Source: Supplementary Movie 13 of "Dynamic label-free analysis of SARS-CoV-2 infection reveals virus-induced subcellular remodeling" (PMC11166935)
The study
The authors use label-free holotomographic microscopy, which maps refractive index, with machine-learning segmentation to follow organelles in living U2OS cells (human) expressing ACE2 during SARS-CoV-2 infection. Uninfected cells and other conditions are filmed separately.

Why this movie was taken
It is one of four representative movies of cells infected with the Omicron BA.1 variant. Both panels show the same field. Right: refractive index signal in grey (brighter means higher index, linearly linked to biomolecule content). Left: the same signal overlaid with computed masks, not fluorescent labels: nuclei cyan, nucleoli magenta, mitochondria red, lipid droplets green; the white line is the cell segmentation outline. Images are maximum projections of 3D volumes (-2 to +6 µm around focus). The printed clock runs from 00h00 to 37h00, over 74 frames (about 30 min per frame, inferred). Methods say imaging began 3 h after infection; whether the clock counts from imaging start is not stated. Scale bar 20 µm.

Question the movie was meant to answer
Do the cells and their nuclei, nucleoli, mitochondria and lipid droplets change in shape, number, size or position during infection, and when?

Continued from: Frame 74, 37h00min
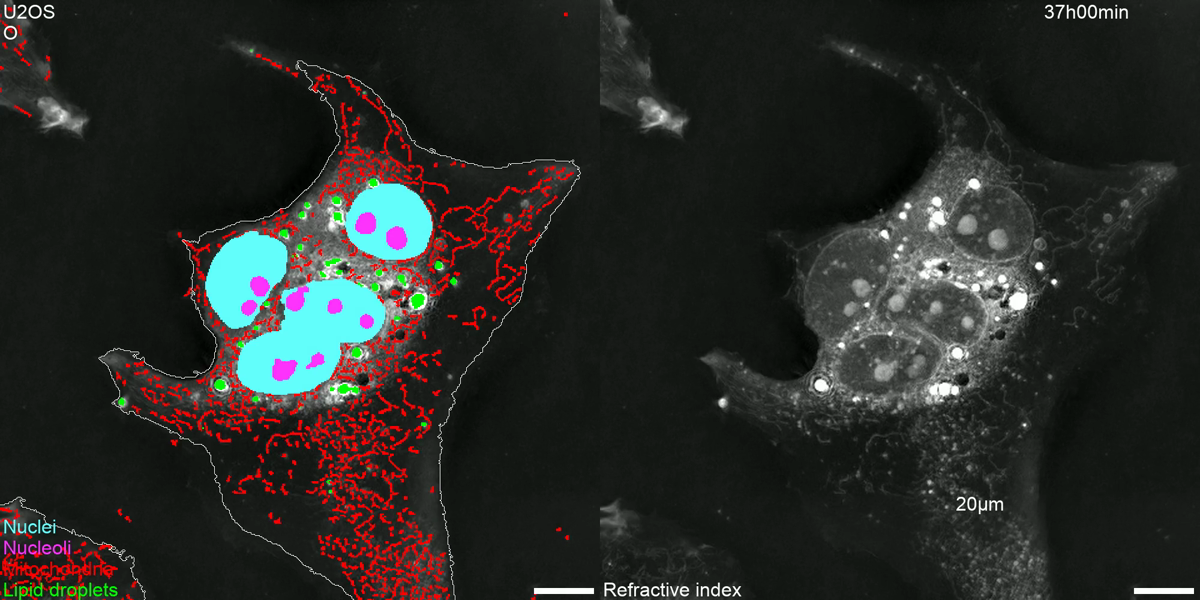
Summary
ACE2-expressing U2OS cells crawl by actin protrusion and rear contraction, and their mitochondria spread or crowd as cell shape changes. Early nuclear movement, commonly about 10 µm per half hour, matches uninfected cells once the two-fold error in the printed bar is allowed for. Through 07h00 the cells repeatedly touched and separated as distinct bodies, with intact nuclei. The middle cell rounded by 08h00 but did not divide. An incoming cell pressed against a vacuolated neighbour; the seam between them lasted until about 17h00 and was gone by 19h00, probably the first fusion seen. Between 20h00 and 20h30 the rounded cell's dense body disappeared into the spread cell, and by 21h00 four nuclei shared one cytoplasm, very probably a syncytium. In other work, spike binding to ACE2 on neighbours drives such fusion (PMC8104966). The nuclei stayed separate around a granular, probably microtubule-organised centre, and turned together from about 32h00 to 37h00. Meanwhile the margin spread, contracted and formed tails, so the syncytium stayed alive. Bright lipid droplets accumulated after 19h00, while mitochondria stayed short in places but kept long threads elsewhere.

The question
The movie answers it partly. The clearest change is from single-nucleus cells (00h00, 06h30) to a probable four-nucleus syncytium by 21h00, which persists to 37h00. Nuclei clustered but kept their envelopes. Nucleoli persisted but became rounder: in the middle cell's nucleus, which can be followed into the syncytium, an elongated largest nucleolus (width about 0.4-0.6 of length through 04h00) and smaller ones gave way to two nearly round ones (about 0.9) from 21h00, a change already under way by 06h30. In two uninfected movies nucleoli showed no such rounding over the same hours. Masked droplet area rose from under 1% of nuclear area in the first hours to about 3% at 21h00 and nearly 6% at 37h00, against 0.3% or less in those controls and 1% or less, without a rise, in a Syncytin-1 syncytium. Fusion alone therefore explains the droplets poorly, and infection-driven lipid storage, which SARS-CoV-2 triggers in other human cells (PMC7773323), fits well. Mitochondria show no general fragmentation: the share in longer pieces is as high late as early. Cells leave and enter the field and no viral marker is present, so infection is strongly suggested, not shown.

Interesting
1. The middle cell stayed round for about ten hours, with its nucleus visible on and off, then apparently merged by 20h30. Rounding could reflect infection stress or, less likely, failed mitosis, and might favour fusion. I am fairly confident of the merger, not its cause. Tests: split-GFP or differently labelled cells, spike-blocking antibody, and a histone marker.

2. The four nuclei turned together around one granular centre (32h00-37h00), clockwise by about 30° in all. This could mean pooled centrosomes and microtubule motors hold them. The rotation is clear; the mechanism is a guess. Tests: label centrosomes and microtubules, then inhibit dynein or, separately, myosin.

3. Dark, fluid-like vacuoles came and went in single cells (02h30, 10h00) and persisted in the syncytium (21h00-37h00), beside bright droplets and granules. Uninfected control cells also carry such vacuoles, so they are not in themselves a sign of infection. They could be macropinosomes or swollen endolysosomes rather than progressive damage; their identity is open. Tests: fluorescent dextran uptake, LAMP1 and neutral-lipid dyes.

